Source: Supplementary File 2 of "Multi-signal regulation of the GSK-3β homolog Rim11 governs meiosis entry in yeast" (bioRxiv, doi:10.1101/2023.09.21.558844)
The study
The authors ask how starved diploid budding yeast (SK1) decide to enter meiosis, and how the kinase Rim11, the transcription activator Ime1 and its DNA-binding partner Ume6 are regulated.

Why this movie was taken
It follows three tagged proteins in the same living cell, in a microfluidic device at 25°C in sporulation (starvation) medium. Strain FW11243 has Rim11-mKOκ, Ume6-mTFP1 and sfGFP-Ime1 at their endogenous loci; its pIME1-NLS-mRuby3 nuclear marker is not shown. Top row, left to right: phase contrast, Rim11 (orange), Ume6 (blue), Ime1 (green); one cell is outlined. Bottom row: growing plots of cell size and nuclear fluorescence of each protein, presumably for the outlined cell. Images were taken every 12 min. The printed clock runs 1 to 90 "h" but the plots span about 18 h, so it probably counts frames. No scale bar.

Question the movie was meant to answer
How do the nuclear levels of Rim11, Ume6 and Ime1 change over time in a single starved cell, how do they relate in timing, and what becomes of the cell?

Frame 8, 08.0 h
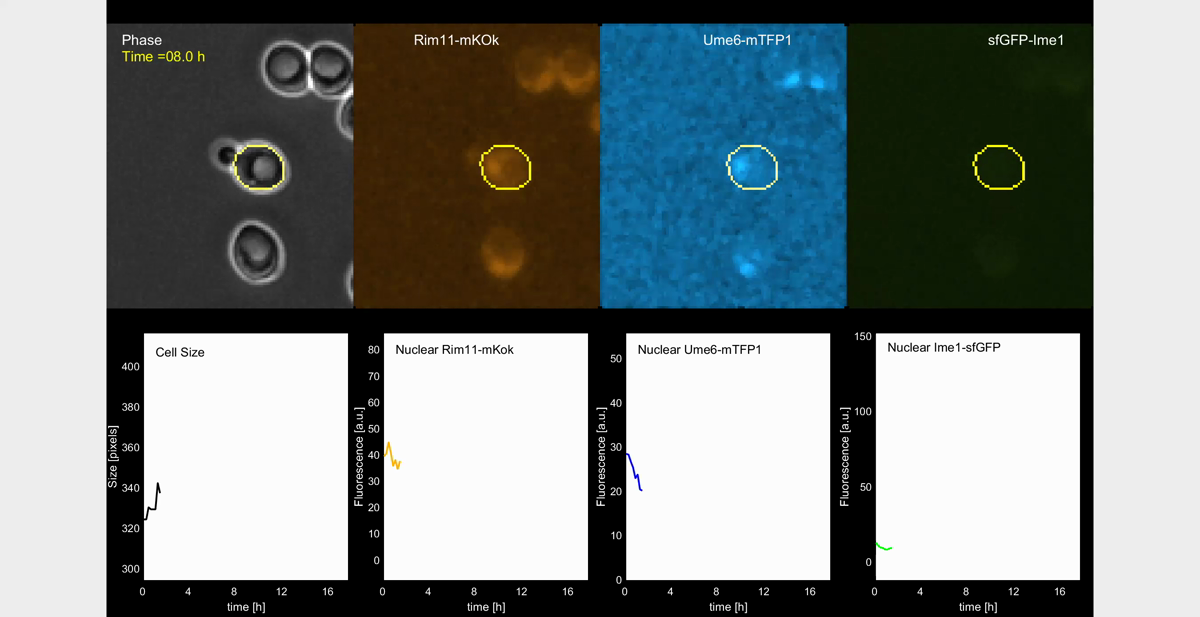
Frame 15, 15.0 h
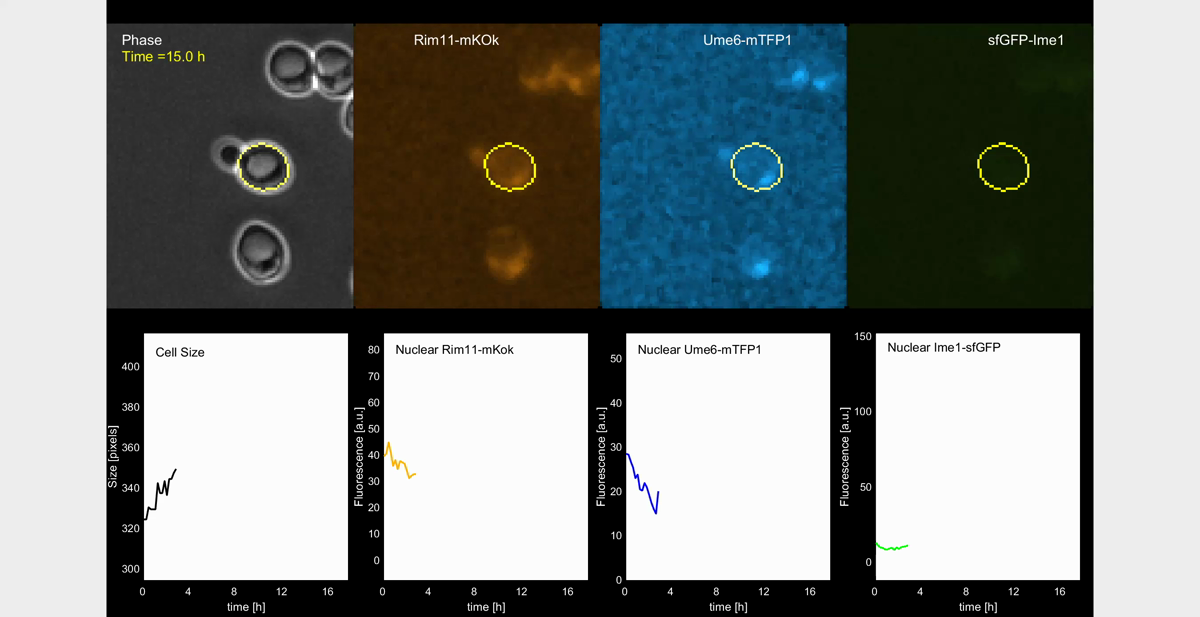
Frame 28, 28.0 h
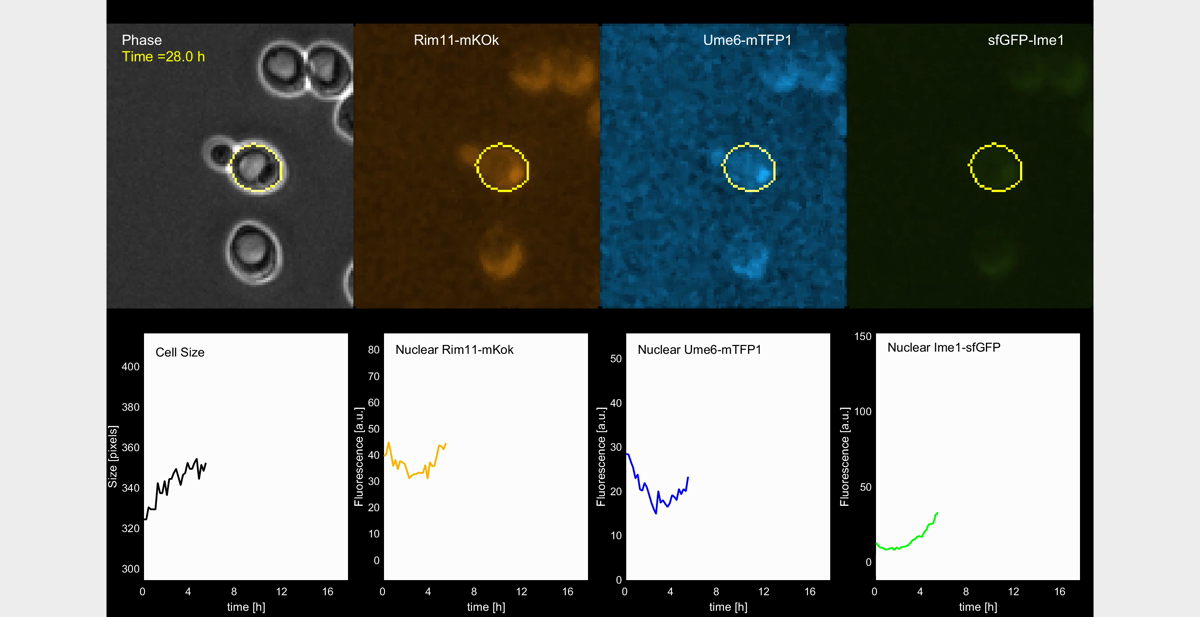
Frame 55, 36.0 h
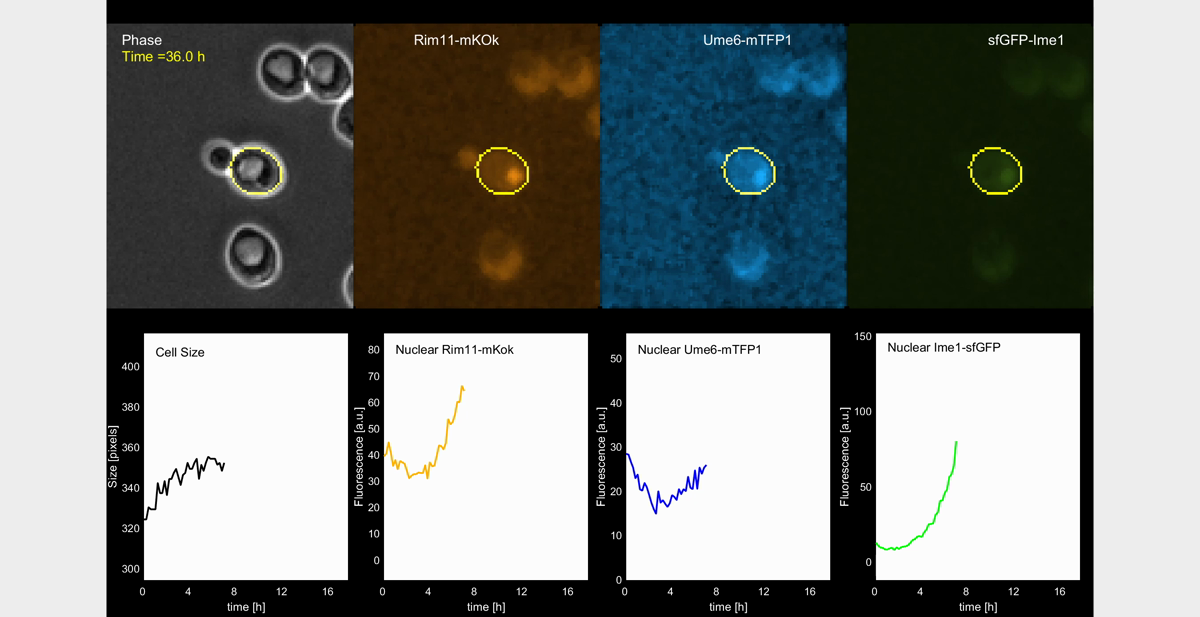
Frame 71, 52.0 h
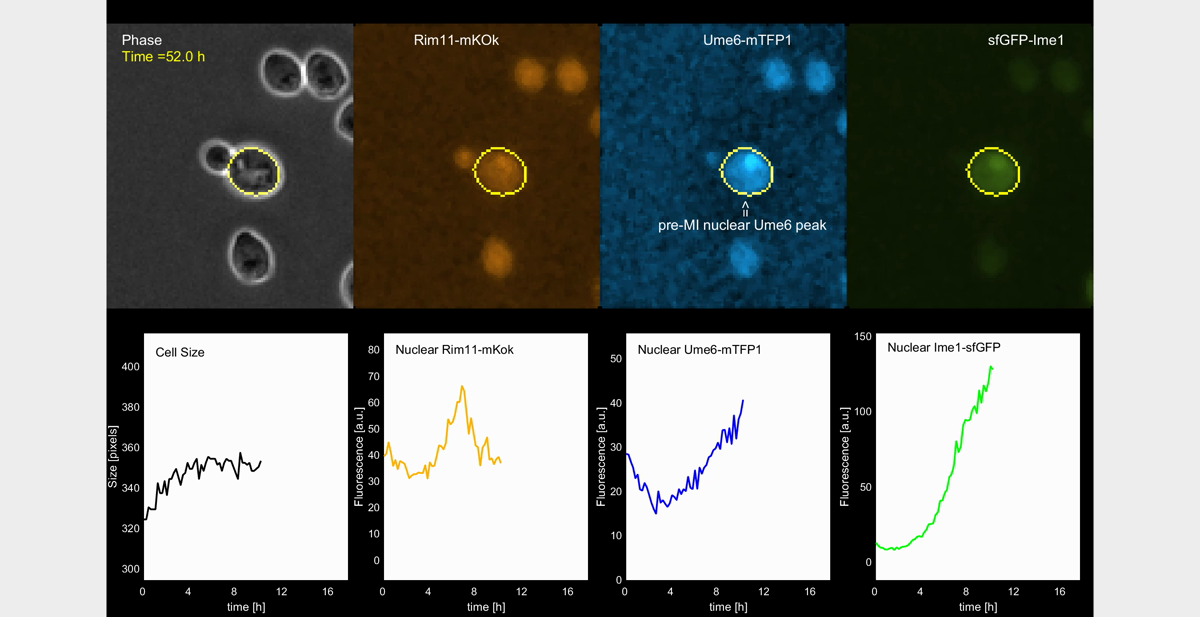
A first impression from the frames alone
Rim11 nuclear pulse starts after Ime1 induction and ends while Ime1 still rises. Seen: Ime1 begins rising near 3 h and nuclear Rim11 after about 4 h. Rim11 peaks near 66 units at 7 h and falls to about 37 while Ime1 climbs toward 130 and Ume6 toward 40. The cytoplasmic Rim11 signal rises as the spot weakens. Inference: an Ime1-only trap for Rim11 does not fit. Regulated export, competition for docking, or release after substrate phosphorylation could make the kinase act as a timed pulse.

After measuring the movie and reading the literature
Nuclear Rim11 falls while Ime1 still rises
In one starved yeast cell that goes on to form spores, the kinase Rim11 builds up in the nucleus for a few hours and then falls while its partner Ime1 is still rising, a pattern the source paper itself already plots and discusses.

Starved diploid yeast need the kinase Rim11, the activator Ime1 and its DNA partner Ume6 to start meiosis. The first reader noticed that Rim11 visits the nucleus only briefly, while Ime1 is still accumulating, and argued that Ime1 cannot be the sole trap.

What is untested comes first: no movie, and no experiment I found in the paper, shows why nuclear Rim11 falls, and export was not measured.

The observation holds in the one cell plotted. The Rim11 trace rises from 33 to 66 at 6.8 h and is back to 36-39 by 9.4-10.4 h, while Ime1 climbs from 75 to about 130 and Ume6 to 40. With the nucleus defined from Ume6, Rim11 goes 71, 117, 97, 92, 77, and its ratio to the rest of the cell 1.59, 2.04, 1.46, 1.32, 1.09. Three results go against the wording. The raw fall by 9-10 h is about 17%, not 40%. Rim11 starts later only by first departure from baseline (4.3-4.5 v 2.1-2.7 h); by half-rise it is earlier. The cytoplasmic gain starts before the fall and is four times the nuclear loss, as the vacuole breaks up, so it cannot be read as exported Rim11.

In the paper's other movie, with another fluorophore and histone-marked nuclei, 6 of 6 scored sporulating cells lose 23-49% of nuclear Rim11 within 5 h, against 4-22% in 7 non-dividing cells (p=0.001). The preceding rise does not separate the groups (p=0.23). This movie lacks the red marker whose image is subtracted from mKOk, so unmixing is not the sole cause; it may deepen the fall here.

The finding is the source paper's own. Figures 1E-J, 7B-E and S7E plot it, the text describes the decline and the clusters where Ime1 rises first, and the Discussion proposes exit once phosphorylated complexes form, as does the EMBO J version. Kinase-dead Rim11 shows no rise and fall, and loss of Ime1 lowers early enrichment. The fall also occurs, earlier, with TORC1 inhibited. But ime1-delete equals wild type at 4 h, and the model produces the pulse by an inserted decay term. Loss of protein may contribute. Anchoring Rim11 out of the nucleus abolishes meiosis (3 of 3); NLS-Rim11 lowers but does not block it.

Open: whether substrate phosphorylation triggers the fall, whether the fall matters, and why Fig S7A shows no pulse. Observation real, timing and favoured explanation published, low novelty.

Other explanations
1. Delayed shut-off of nuclear Rim11 independent of Ime1 (about 20%). For: the authors' model makes the pulse with a decay term driven by a delayed starvation signal, and Ime1 off leaves the modelled pulse unchanged (Fig 7G); a chosen term, not a test. Against: Fig 5A,B.
2. Lower Rim11 amount (destruction, dilution) as main cause (about 12%). For: mean whole-cell and cytoplasmic Rim11-mNG fall after about 6-8 h (Fig 1E, S1C) and cell-mean intensity falls towards MI (Fig S4C). Against: nuclear/cytoplasmic ratio also falls (Fig 1G); whole-cell Rim11 does not fall in this cell (64 to 70-72); ring signal 5 h after the peak is 0.88-1.61 times its peak value, up in 5 of 6 sporulating neighbours.
3. Colour-unmixing artefact (under 5% as sole cause). 0.51 x the red image is subtracted from mKOk, and the red marker is nuclear and IME1-driven, so oversubtraction would fake a fall. Not testable here (red channel not shown). Against: the same fall in Rim11-mNG cells without mRuby3. It may exaggerate this movie's fall. Fig S7A, where nuclear Rim11-mKOk rises to about 20 h with no pulse, conflicts with Fig 7B-D and is unexplained in the text I read.
4. Vacuole break-up or nuclear movement (under 5%): spot already weaker in frames 57-60 with the vacuole mostly intact, though brightness fluctuates (frame 58 is bright).
5. Bleaching or focus: rejected.

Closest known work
Nearest, opened in passages: PMC11294583 (EMBO J 2024, published version of the source). Same pulse, same order, same proposal ('EMG transcription initiates, and Rim11 exits the nucleus'). Left as new: nothing in the timing; only the measurement notes here (plotted fall larger than raw fall, onset order depends on criterion). Leads seen only as abstract openings, not opened: PMC10550318 (Ume6 as driver of early genes), PMC8224235 (Ume6 as stable platform), PMC9352556 (Rim11 and Pah1); none mentions a nuclear Rim11 pulse in the opening.

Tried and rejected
Held frames mistaken for time: removed. First outline segmentation failed, redone. Focus and bleaching: rejected. Cytoplasmic gain as released Rim11: rejected, gain about 4 times loss. Unmixing as sole cause: rejected from the mNG movie. Rise as the mark of sporulating cells: not supported by my tracks (p=0.23); only the fall separates them. Any peak picked as a maximum must fall afterwards, so the fall was compared with non-dividing nuclei handled the same way. Tracks 2, 10, 13, 15 discarded. Pixel values are display-scaled video, so only directions and rough ratios are meaningful.

